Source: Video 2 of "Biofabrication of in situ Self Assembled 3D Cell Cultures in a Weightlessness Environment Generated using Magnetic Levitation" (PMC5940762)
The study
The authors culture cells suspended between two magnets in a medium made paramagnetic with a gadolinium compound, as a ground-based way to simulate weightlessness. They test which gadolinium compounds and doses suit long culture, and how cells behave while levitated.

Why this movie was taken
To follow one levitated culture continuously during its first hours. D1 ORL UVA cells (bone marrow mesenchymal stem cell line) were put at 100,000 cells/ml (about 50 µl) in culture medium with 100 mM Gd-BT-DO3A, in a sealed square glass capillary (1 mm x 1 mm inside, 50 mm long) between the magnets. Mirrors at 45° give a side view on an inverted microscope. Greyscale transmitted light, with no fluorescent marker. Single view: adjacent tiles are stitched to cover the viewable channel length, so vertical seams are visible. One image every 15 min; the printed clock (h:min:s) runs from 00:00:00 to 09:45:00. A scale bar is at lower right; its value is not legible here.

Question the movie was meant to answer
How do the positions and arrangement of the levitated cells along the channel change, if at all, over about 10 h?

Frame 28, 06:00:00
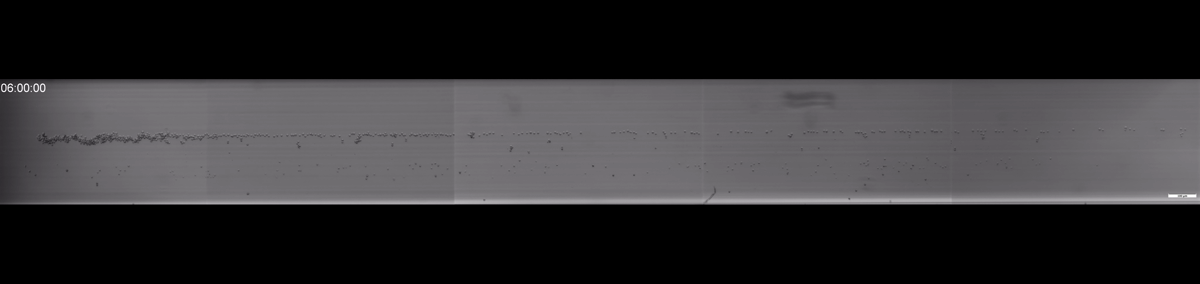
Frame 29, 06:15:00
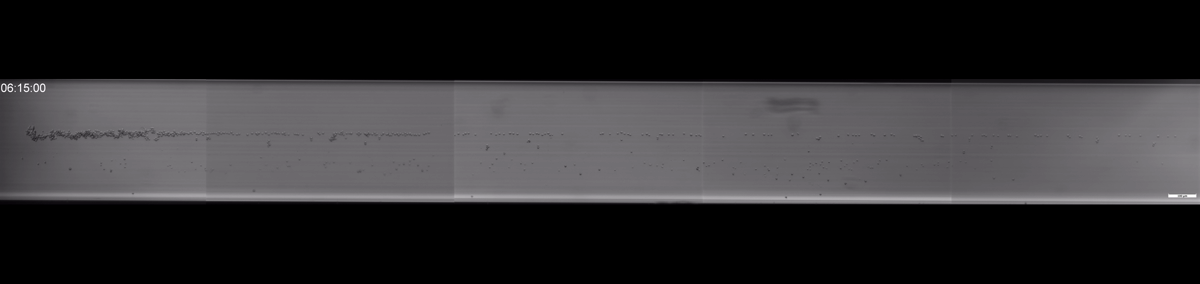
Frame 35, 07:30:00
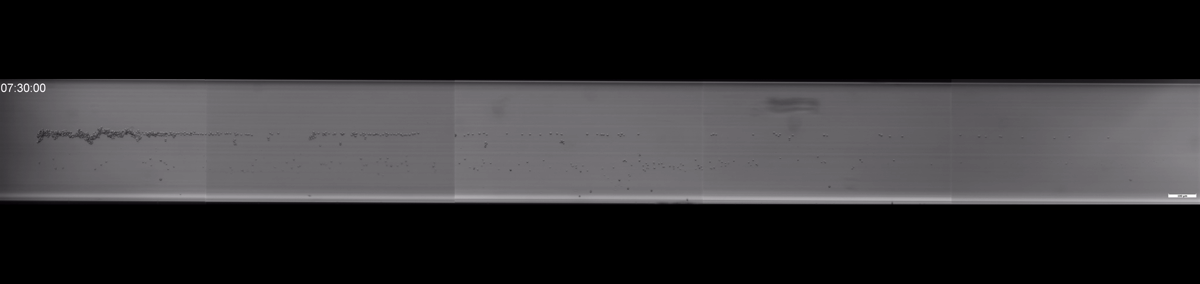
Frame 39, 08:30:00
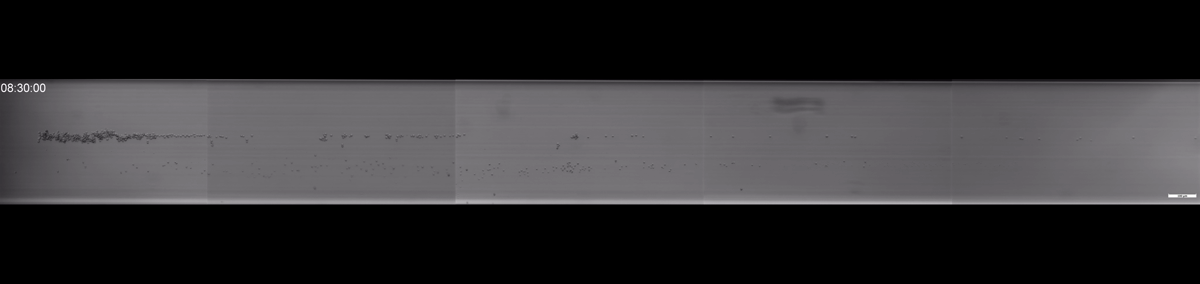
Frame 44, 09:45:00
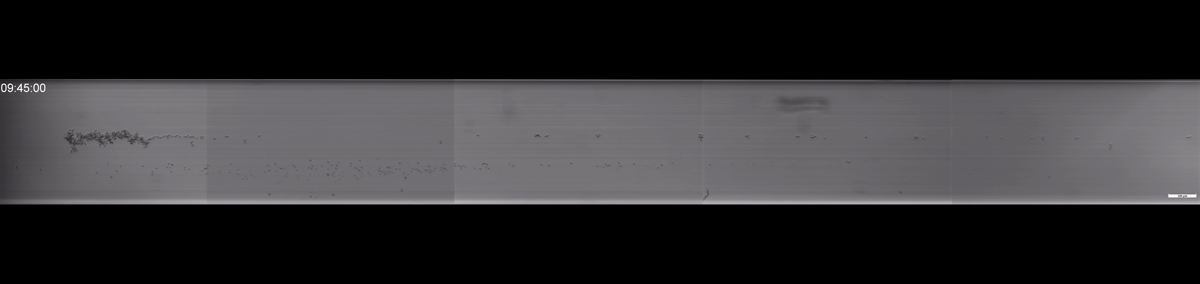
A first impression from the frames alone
The cord shortens and thickens after cell arrival has largely stopped. Seen: from 08:30 to 09:45 the dense stretch shortens from about 0.95 to 0.7 mm. Its free end retreats about 0.15 mm after allowing for the slight shift of the fixed glass marks, in every interval shown, while the inner edge moves much less. The cord also gets deeper. Few cells arrive in this period, so crowding by newcomers explains it poorly. Inference: growing cadherin contacts or cortical actomyosin tension could be shortening a levitated aggregate that has no substrate to pull on, the first step toward a spheroid. Converging flow that folds a flexible chain remains a real alternative.

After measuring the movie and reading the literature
Levitated cell cord shortens as surroundings converge
A floating string of bone-marrow stem cells gets shorter and thicker late in a ten-hour movie, as its authors already reported, and the few unattached cells that could be followed beneath it converge at about the same rate, so the movie does not show that the cells are pulling themselves together.

The cause of this shortening cannot be tested in the movie: there are no fixed cells, beads or inhibitors, and no free cells at cord height beyond the free end. What can be said is as follows, from one cord in one channel.

The floating cells first form a long thin row, and by about 5 h a dense cord stands at the left with a single-file tail to its right. The reader's observation is right. After correcting for a 5 px shift of the glass marks, the cord goes from about 120 to 89 px, roughly 0.96 to 0.71 mm, between 08:30 and 09:45. The free end moves in by about 20 px, the inner edge by 3-11 px, and depth rises from 10 to 14.5 px (images). Two details change. The free end advances in 4 of 5 intervals. And shortening was already under way from about 04:30, then stalled and partly reversed around 07:45-08:30.

The surroundings are moving too. A kymograph shows separate upper-row cells travelling over millimetres, away from one point and towards the cord. A lower layer of unattached cells beneath the cord also moves. In the late window, 8 or 9 of these cells could be followed in each of three overlapping sets of frames, against a null maximum of 3, 3 and 7. They converge at about 6-7% per 15 min; the cord shortens at 4-6%. Under the cord's outer part the tracked cells all move towards the inner edge, which itself barely moves, matching the cord's one-sided retreat. So the condition the reader named as refuting active contraction is approached.

It is not fully met. A cruder fit gave only about 3% and failed its null in 4 of 7 frame pairs, one tracking window found nothing above chance, the tracers are few and at another height, and a doublet beyond the tail drifts away in the last intervals while the free end still creeps in. The paper's own MDA-MB-231 clusters stay 4.8-fold longer than D1 clusters at 24 h, so cell properties matter to the final shape. I put converging drift folding a sticky chain at about 60% as main driver, and active or adhesive compaction at about 25%. Whether the drift is flow or axial trapping is unknown; the published field simulation covers only the cross-section.

The source paper reports the finding in words, as shortening of the cluster between 5 and 10 h, and shows it in Supplementary Fig. 10. Compaction of other levitated cultures is published. What this check adds is a caution: measure axial drift before reading such shortening as cell-driven.

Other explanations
Active or adhesive compaction: about 25% as main driver, perhaps 50% as a contributor. For: free end advances while inner edge is nearly still; cord thickens; late doublet moves away. In the paper, D1 clusters of 5000 cells are short and compact at 24 h, whereas loosely adhering MDA-MB-231 clusters under the same conditions are 4.8-fold longer, so cell type affects final length. Against: nearby free cells converge at a comparable rate; shortening is not monotonic; no perturbation. Adhesion alone, without contractility, would also explain the cell-type difference. 
Axial magnetic or density-dependent trapping without flow: possible; the paper's field simulation covers only the cross-section, not the axis. Opposed motion of upper and lower layers at frames 20-28 and later reversal favour flow, but do not prove it. 
Newcomer crowding: a small contribution possible (darkness +12%); cannot by itself move the free end inward. 
Stage or stitching drift: rejected. 
Focus or vignetting at the left: contrast is weaker, but the tip is visible by eye.

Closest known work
PMC5940762 (opened; source paper): same movie and same shortening at 5-10 h. What is left is only the rate and the accompanying drift, from one channel. 
PMC7363443 (opened, passages): magnetic levitational assembly of preformed chondrocyte spheroids with gadobutrol in space, with fusion and modelled compaction; not single cells, not a cord. 
PMC10197840 (opened, passages): acoustically levitated human MSCs give compact spheroids in 12-24 h with raised F-actin and E-cadherin; different levitation. 
PMC10403547, PMC10511042 (not opened, abstracts only): adhesion and actomyosin tension in aggregate shape. 
A search for convection in levitation capillaries found no direct match (openly licensed papers only).

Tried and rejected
The first kymograph was saturated and redone after streak removal and glass correction. A column-count segmentation broke up the cord and was replaced by envelope depth. Window correlation in late, fast frames hit search limits or had low r. The linear-drift fit failed its null in pairs 38-39, 41-42, 42-43 and 43-44, and gave inconsistent gradients on the upper chain; individual tracking replaced it, with its own failure at frames 38-41. Stage drift rejected.

